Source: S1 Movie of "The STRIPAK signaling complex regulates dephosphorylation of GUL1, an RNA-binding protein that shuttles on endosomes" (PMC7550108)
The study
The authors work with the filamentous fungus Sordaria macrospora. They study the STRIPAK phosphatase and kinase signalling complex, using proteomics, deletion mutants and live imaging, and look closely at one protein, GUL1, a homologue of the yeast RNA-binding protein Ssd1.

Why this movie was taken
It is part of the basic description of where GUL1 sits in living cells. Hyphae of a gul1 deletion strain express GUL1-GFP (green; the fusion is functional and driven by a constitutive promoter) together with the histone H2A-mRFP (red), which marks nuclei. No drug or other treatment is described. There is a single panel, with green and red overlaid, from widefield fluorescence microscopy of hyphae grown on medium-coated glass slides. Exposure time was 650 ms. The caption gives 50 recorded frames, each held on screen for a third of a second, so many file frames are repeats. The printed clock is in seconds and runs from 0 to 162.103. Scale bar 20 µm.

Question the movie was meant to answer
How is GUL1 distributed inside living hyphae, where is it relative to the nuclei, and does its distribution change over time?

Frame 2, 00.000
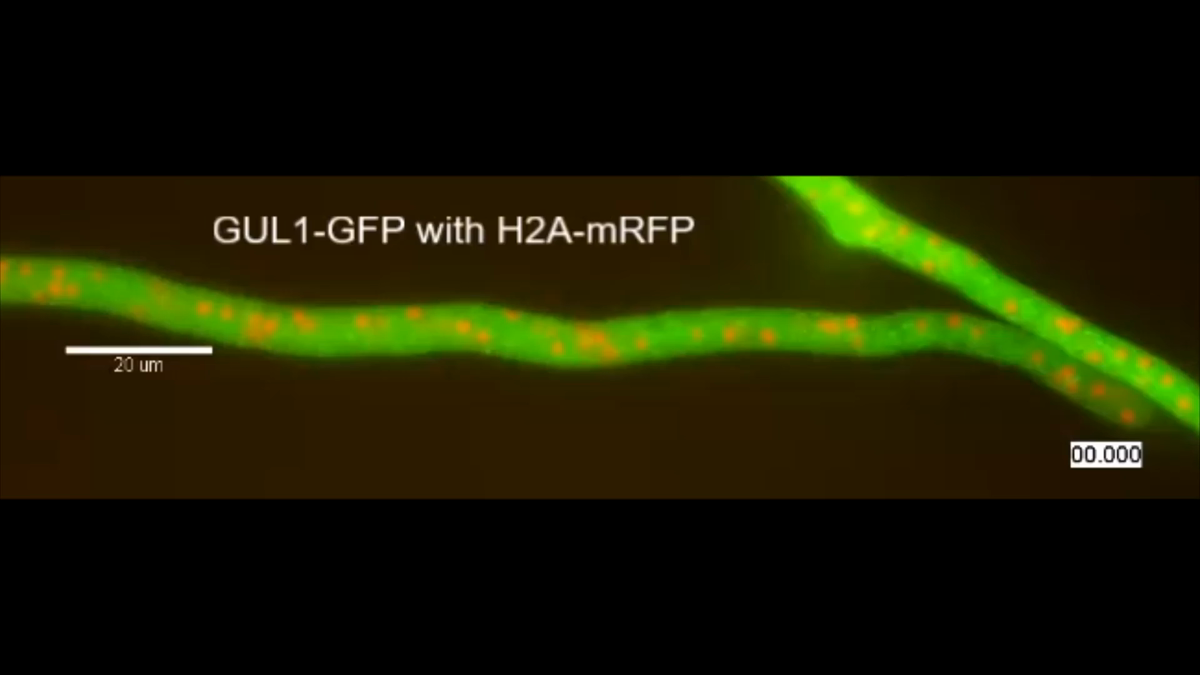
These Sordaria hyphae are multinucleate tubes, about 6–7 µm wide, in which many nuclei share one cytoplasm. In filamentous fungi generally, septal pores connect neighbouring compartments, while motors on microtubules and bulk flow toward growing tips move nuclei, organelles and RNA-protein particles. GUL1 is a homologue of yeast Ssd1, which binds mRNAs, many encoding cell-wall proteins, and influences their translation and localisation; its study here alongside STRIPAK raises a possible link between phosphorylation signalling and mRNA control. The movie asks whether GUL1 stays diffuse or gathers into particles, and whether these move or associate with nuclei.

At the start, most GUL1-GFP fills the cytoplasm of both hyphae, with a few faint puncta standing out in the dimmer one, as expected if a small share of GUL1 sits in RNA-protein complexes, though one frame cannot identify them. H2A-mRFP marks dozens of nuclei, some clustered and others spaced singly. GUL1-GFP is dimmer at most nuclei than in the cytoplasm beside them, so the fusion appears largely kept out of nuclei; cytoplasm above and below fills in part of each gap, and a small nuclear share cannot be excluded. The dimmer hypha narrows to a rounded, tapered end. The brighter hypha may simply be thicker, better focused or express more fusion; because the promoter is constitutive, brightness does not report native gul1 regulation.

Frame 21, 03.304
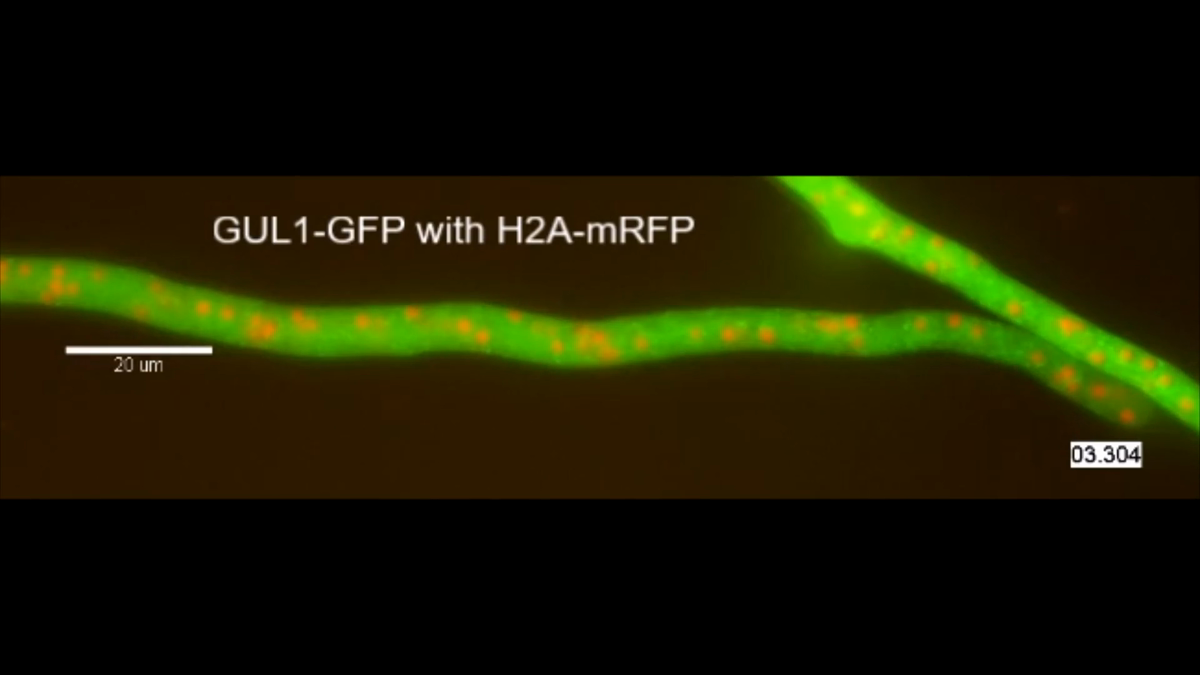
The two hyphae behave differently over these 3 seconds. In the brighter one, several nuclei move together by roughly half a micrometre, away from the bulge and toward where it runs alongside its neighbour, while the hyphal outline stays put. The mottled GUL1-GFP pattern of the cytoplasm shifts the same way by about 0.3–0.4 µm. Cytoplasm and nuclei moving together suggest slow bulk flow, although one interval is short evidence. Nuclei in the dimmer hypha barely move, so drift of the whole preparation is an unlikely explanation.

GUL1 remains mostly diffuse. In the narrowing stretch and tapered end of the dimmer hypha, about half of the fine puncta keep their places while others appear or vanish around nearly stationary nuclei. Some particles may therefore be held while others move, or pass in and out of focus; with about 3 seconds between exposures a moving spot cannot be followed reliably. There is no evidence yet that GUL1 is assembling into more particles.

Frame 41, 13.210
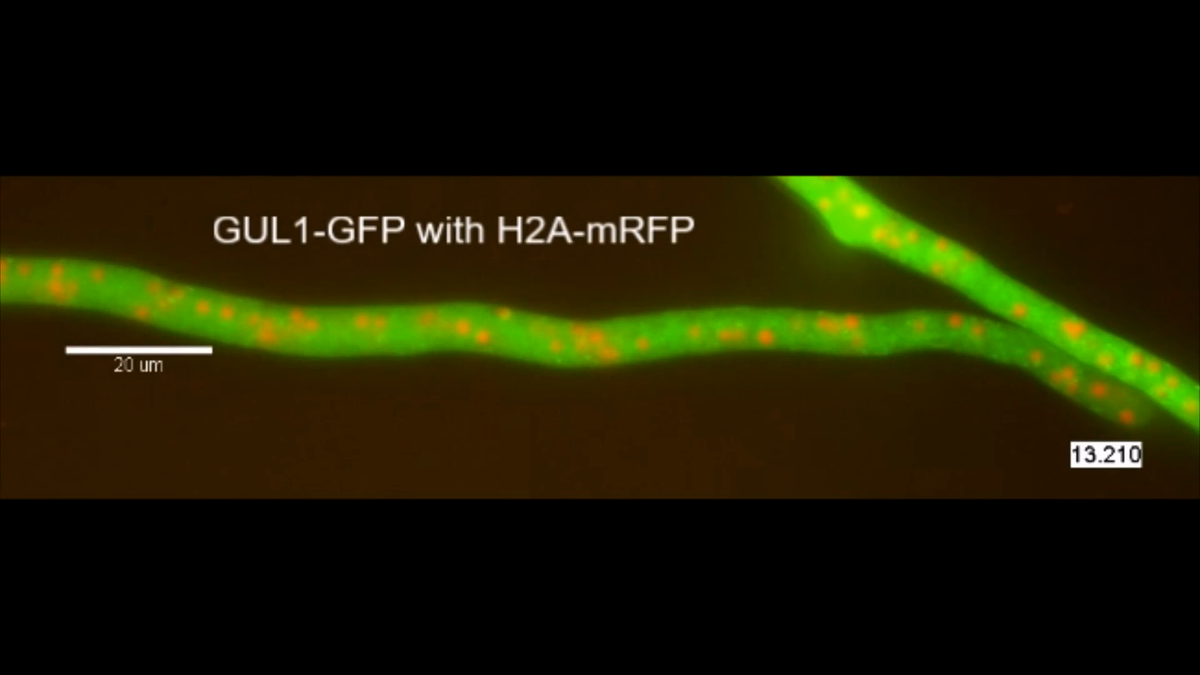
In the brighter hypha, nuclei keep drifting away from the bulge over these 10 seconds, but not as a rigid file. Along the stretch beside its neighbour they advance by about 0.5 to 1.6 µm, so some gaps narrow, and the cytoplasmic GUL1-GFP pattern shifts along with them by about 0.8–1.1 µm. Slow bulk flow therefore probably carries them all, with unequal speeds reflecting tethering to the cytoskeleton, motor pulling or differing depth in the tube.

Most nuclei in the dimmer hypha stay put, but the earlier impression of near stillness needs qualifying: in its middle stretch two nuclei appear to shift by 1 to 2 µm toward each other. Uniform flow cannot produce opposing moves, so microtubule motors are the likelier cause there, though microtubules are unlabelled.

GUL1 remains largely cytoplasmic. Near the tapered end more than half of the puncta are still where they were 10 seconds earlier and the rest have changed around nuclei that hold position, so the particles include a stationary and a changing share. The puncta show no clear net gain, so a larger pool is not visibly condensing.

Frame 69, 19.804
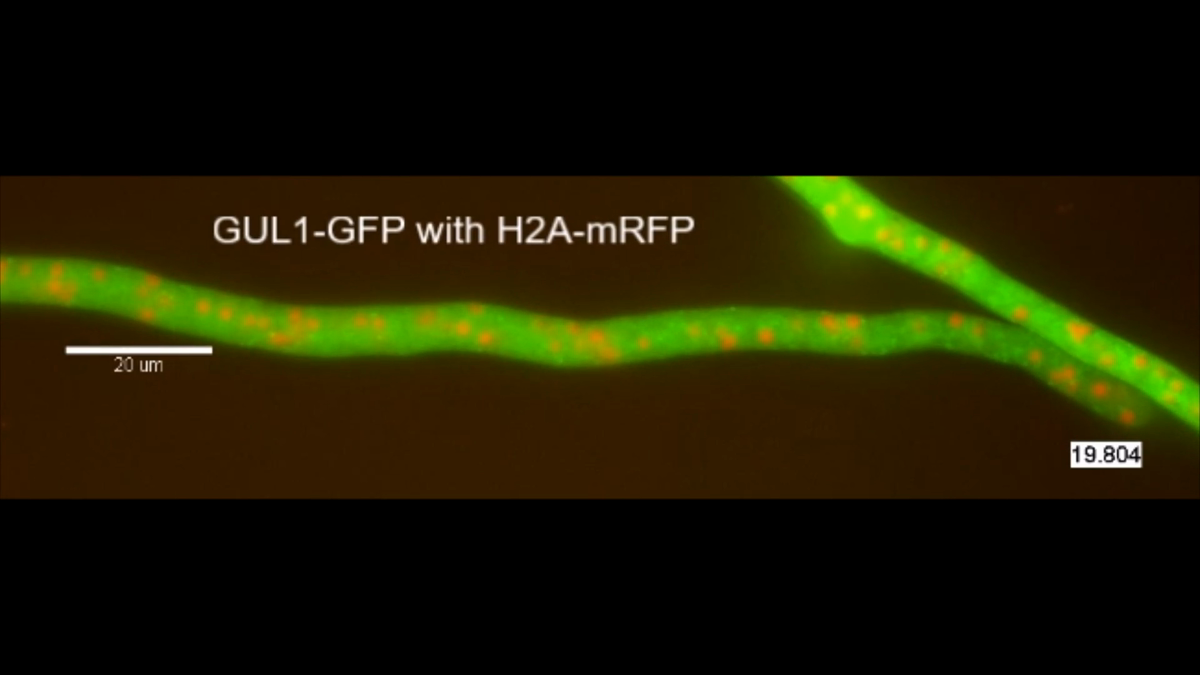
Single nuclei in the dimmer hypha are being transported past resting neighbours. One in the middle, near the upper wall, moves about 3.5 µm away from the tapered end over 6.6 seconds, roughly 2.5 µm in the first half and 1 µm in the second, while two nuclei beside it hardly move. A second, nearer the far end of the visible hypha, runs about 4 µm the same way. Between them, a nucleus at the lower wall creeps about 1.5 µm the opposite way, toward the tapered end. Such solitary, opposing runs support motors, probably working on microtubules, because bulk flow should carry neighbours in one direction.

In the brighter hypha most nuclei continue their drift away from the bulge by about 0.3 to 1.1 µm, and the GUL1-GFP pattern moves about 0.5 µm with them, so slow flow remains plausible. One nucleus between the bulge and the cluster outpaces this, advancing about 1.5 µm.

GUL1 keeps its mostly diffuse distribution. In the narrowing stretch and tapered end, over half of the fine puncta keep their places and others change around still nuclei. No bright GUL1 particle visibly leads the mid-hypha nucleus on its run. Slight differences in puncta visibility could be focal, so they do not show new assembly.

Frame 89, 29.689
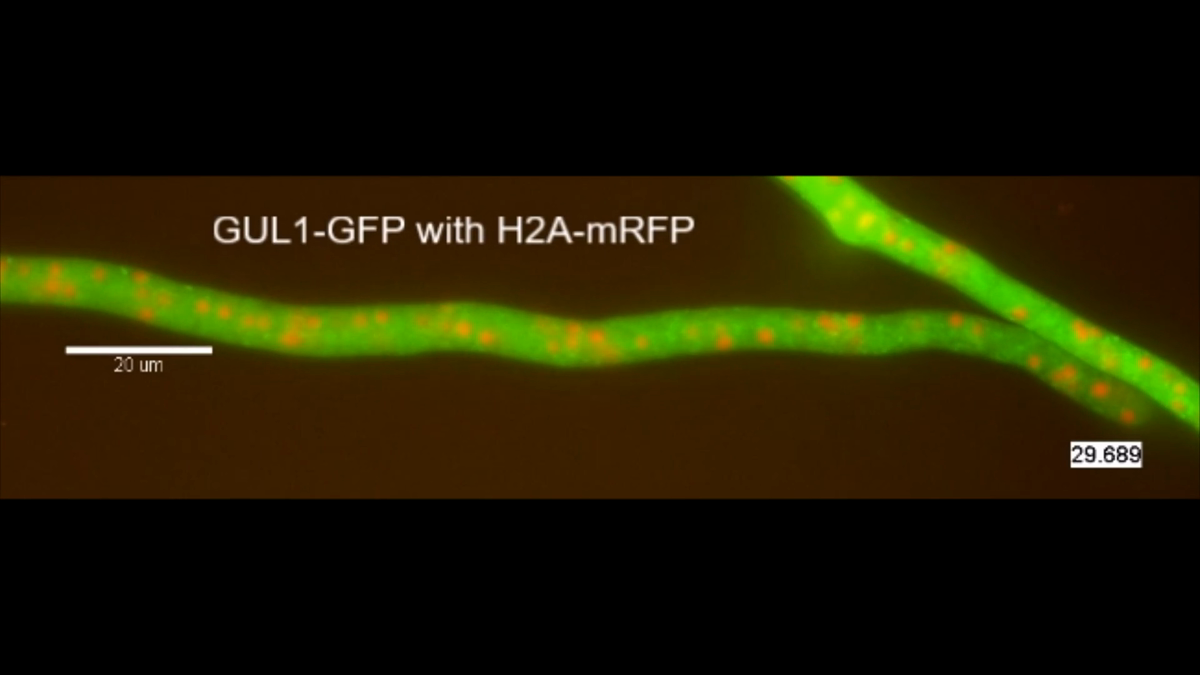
Nuclei in the dimmer hypha travel both ways at once. The one near the upper wall continues its run away from the tapered end, covering about 4 µm in this interval, mostly in the last third, while the two nuclei just beneath it hold position. Meanwhile the lower-wall nucleus keeps creeping toward the tapered end by about 1.5 µm, and a nucleus near the far end sets off again the other way. Uneven motor pulling, probably along microtubules, explains this better than flow. The nuclei at the tapered end stay still.

Transport in the brighter hypha becomes less uniform. Nuclei at the bulge and those farthest along still shift about 0.5–1 µm away from it, and the cluster between them moves similarly, but the single nucleus just behind that cluster stalls and another nearer the bulge advances about 2.5 µm. The GUL1-GFP pattern still shifts by about 0.5 µm, so weak flow probably continues, with individual nuclei held back or pulled ahead.

GUL1 stays mostly diffuse. At the end, fine puncta become clearer near the edges of both hyphae, including beside the brighter hypha's cluster. Their simultaneous appearance could reflect sharper focus, so it does not establish assembly, and they do not accumulate around nuclei in general.

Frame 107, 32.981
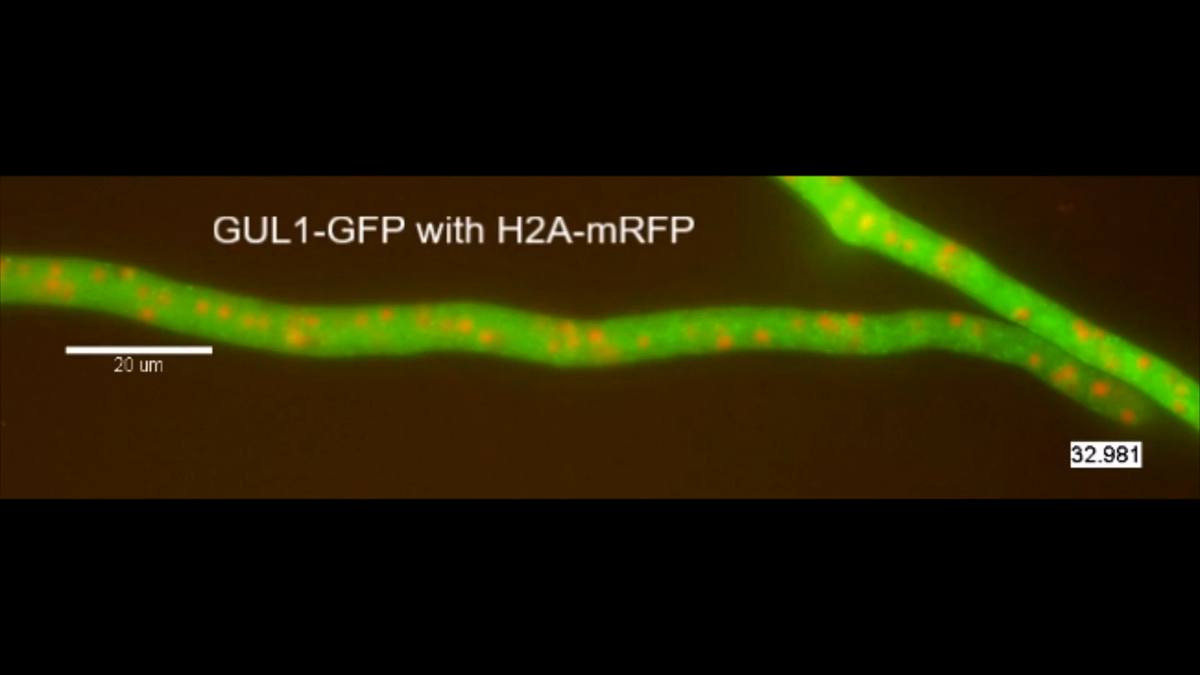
The solitary nucleus in the middle of the dimmer hypha probably keeps running. The best match is a nucleus now about 3 µm farther from the tapered end and deeper in from the wall, roughly 1 µm/s, although a resting nucleus already lies close to that place. Near the far end of the visible hypha, another nucleus shifts nearly 2 µm in the same direction past stationary neighbours. Two others move the opposite way: the lower-wall nucleus and one at the upper wall each gain about 0.7 µm toward the tapered end. Selective pulling therefore acts at several places and in both directions; dynein or kinesin on microtubules could do this, but neither is labelled.

In the brighter hypha the shared drift has nearly stopped: most nuclei move by 0.3 µm or less, and only a small nucleus at the cluster's leading edge advances about 0.5 µm. Any bulk flow has become very weak.

GUL1 stays mostly diffuse. The puncta beside that cluster fade, while nearly three quarters of those in the narrowing stretch and tapered end keep their places around still nuclei. The earlier brightening probably reflected focus or particle movement rather than lasting assembly, and many particles evidently move little over 3 seconds.

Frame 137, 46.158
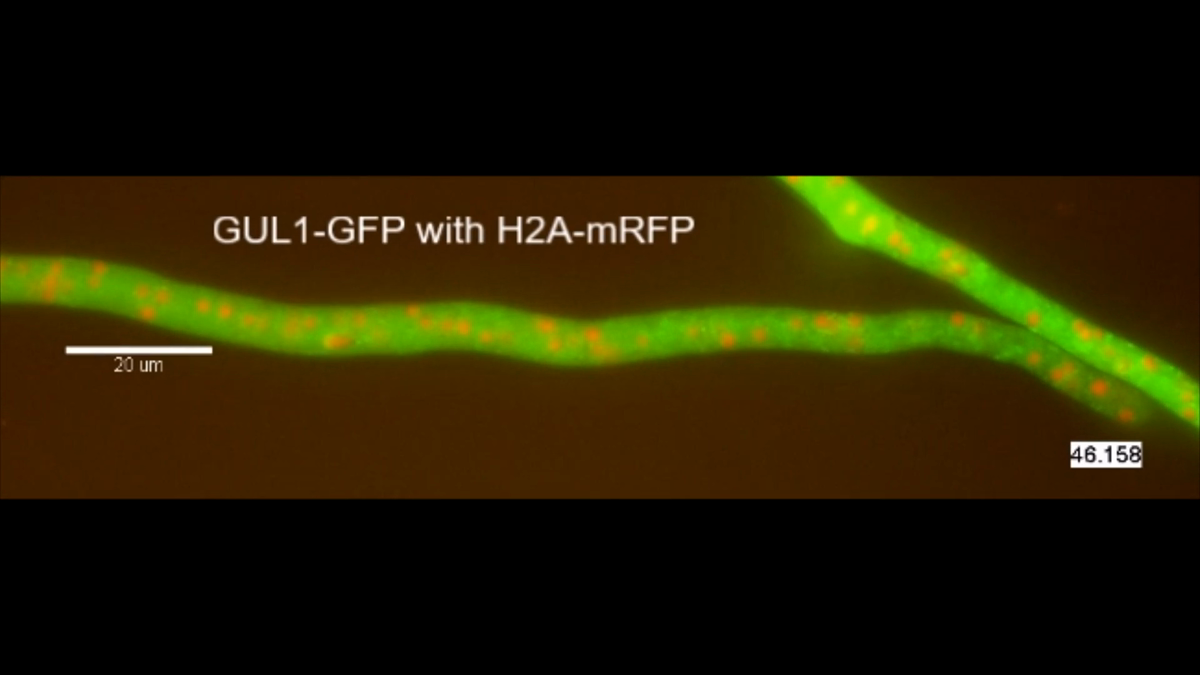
Nuclear transport in the dimmer hypha is plainly bidirectional. Toward the tapered end, one nucleus near the upper wall advances about 4 µm over 13 seconds, and what looks like a stretched nucleus, or two overlapping ones, speeds up along the lower wall and covers about 5 µm. Both travel at roughly 0.3–0.4 µm/s. In the same seconds another mid-hypha nucleus moves about 3 µm the opposite way, and so does one near the far end, by about 4 µm. Opposing travel in one tube fits motors pulling individual nuclei, perhaps on microtubules of mixed polarity, better than flow; the stretching could reflect pulling.

In the brighter hypha, drift away from the bulge resumes: several nuclei gain about 0.7–1.7 µm, with the cytoplasmic GUL1 pattern moving about 0.7 µm, while the tight cluster moves less.

GUL1 stays mostly diffuse, but the brightest new puncta lie just ahead of moving nuclei. From about 40 seconds small spots advance in front of the stretched nucleus, and another runs ahead of the far-end nucleus. They may share its track or be attached to its front. Elsewhere fine puncta stand out near both hyphal edges, mostly away from nuclei; sharper focus could explain that, and it does not demonstrate assembly.

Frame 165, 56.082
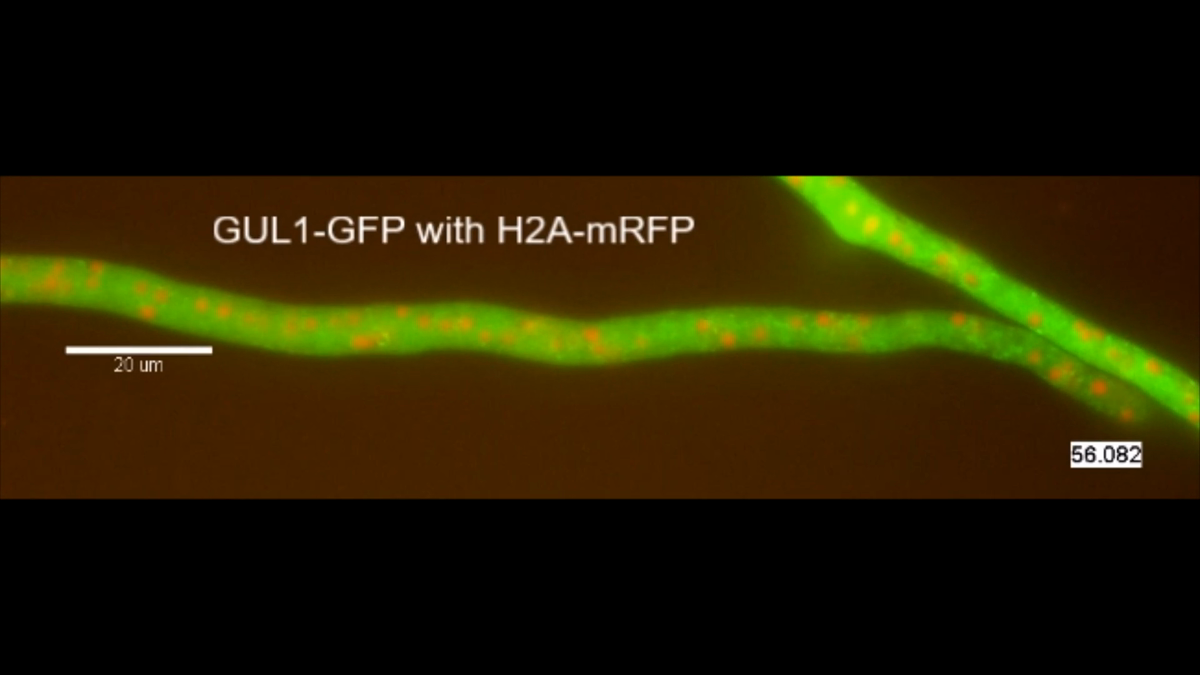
The stretched or double nucleus along the lower wall of the dimmer hypha continues toward the tapered end, covering about 4 µm: roughly 1.5 µm in each of the first two steps and 0.7 µm in the third. The nucleus near the upper wall, which had been moving the same way, backs up by about 1 µm in small steps, and another farther along retreats by 2–2.5 µm. A reversal and opposite runs beside stationary nuclei fit opposing motor forces, probably on microtubules, better than flow.

In the brighter hypha, the pair below the bulge separates: one nucleus advances roughly 2–3 µm while the other falls back slightly. The tight cluster barely moves, while nuclei beyond it gain 0.6–0.8 µm. Uniform flow cannot explain this, and the GUL1-GFP pattern shifts by only 0.1–0.3 µm.

GUL1 stays mostly diffuse, but a cluster of bright GUL1 spots now curves around the front of the lower-wall nucleus, which itself appears as a gap in the GUL1 signal. The spots keep just ahead as it moves, so GUL1 particles may be attached there, pushed, or carried on the same track. Fine puncta persist near hyphal edges and in the narrowing stretch, where half keep their places; there is no clear net gain.

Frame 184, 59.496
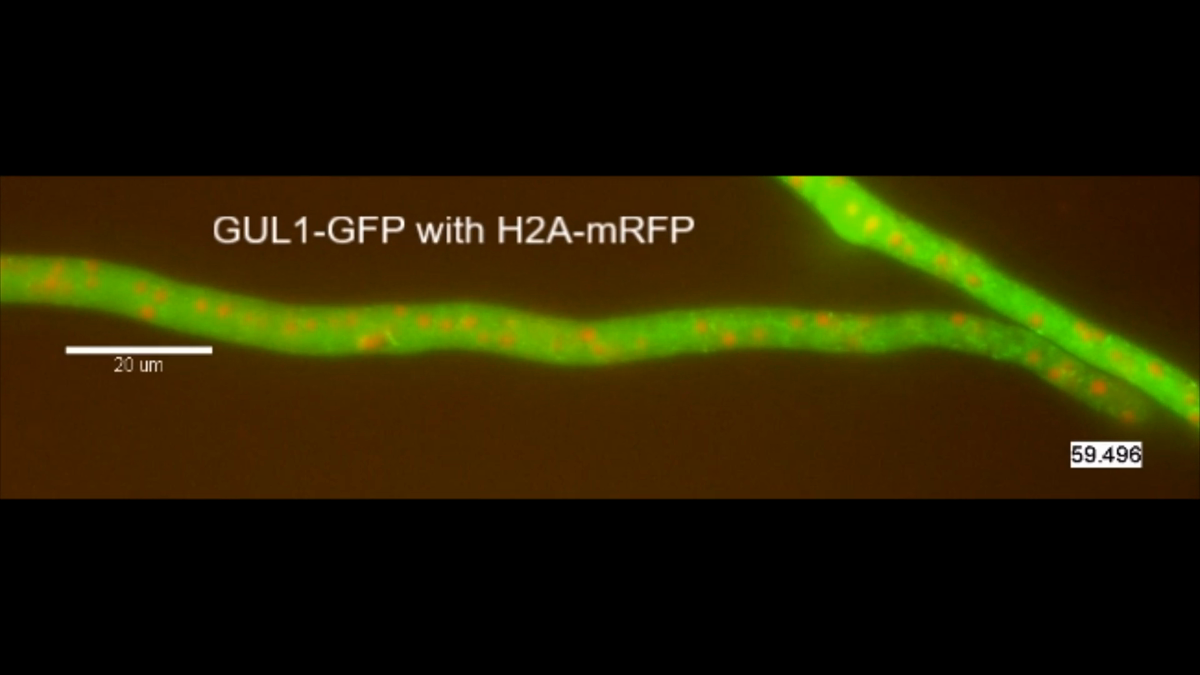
Most nuclei in the dimmer hypha rest over these 3.4 seconds, including those at the tapered end. The stretched or double nucleus on the lower wall slows, shifting only about 0.7 µm toward that end, while the mid-hypha nucleus running the other way probably gains another 2–3 µm.

The GUL1 spots in front of the lower-wall nucleus merge into a bright streak about 2 µm long that hugs its leading edge; in the GUL1 signal the nucleus is a dark body with this streak along its front. The streak overlaps the faint, drawn-out tip of the H2A-mRFP signal, so the two labels coincide partly by position. Several particles lined up there, or one moving during the exposure, could produce it; whether it sits on the nuclear envelope, at a spindle pole body or on a microtubule track is unknown.

In the brighter hypha, nuclei on either side of the tight cluster creep away from the bulge by about 0.1–0.3 µm, so flow is very weak. Elsewhere GUL1 stays mostly diffuse, and some 70% of its fine puncta in the narrowing stretch and tapered end keep their places around stationary nuclei, without net gain.

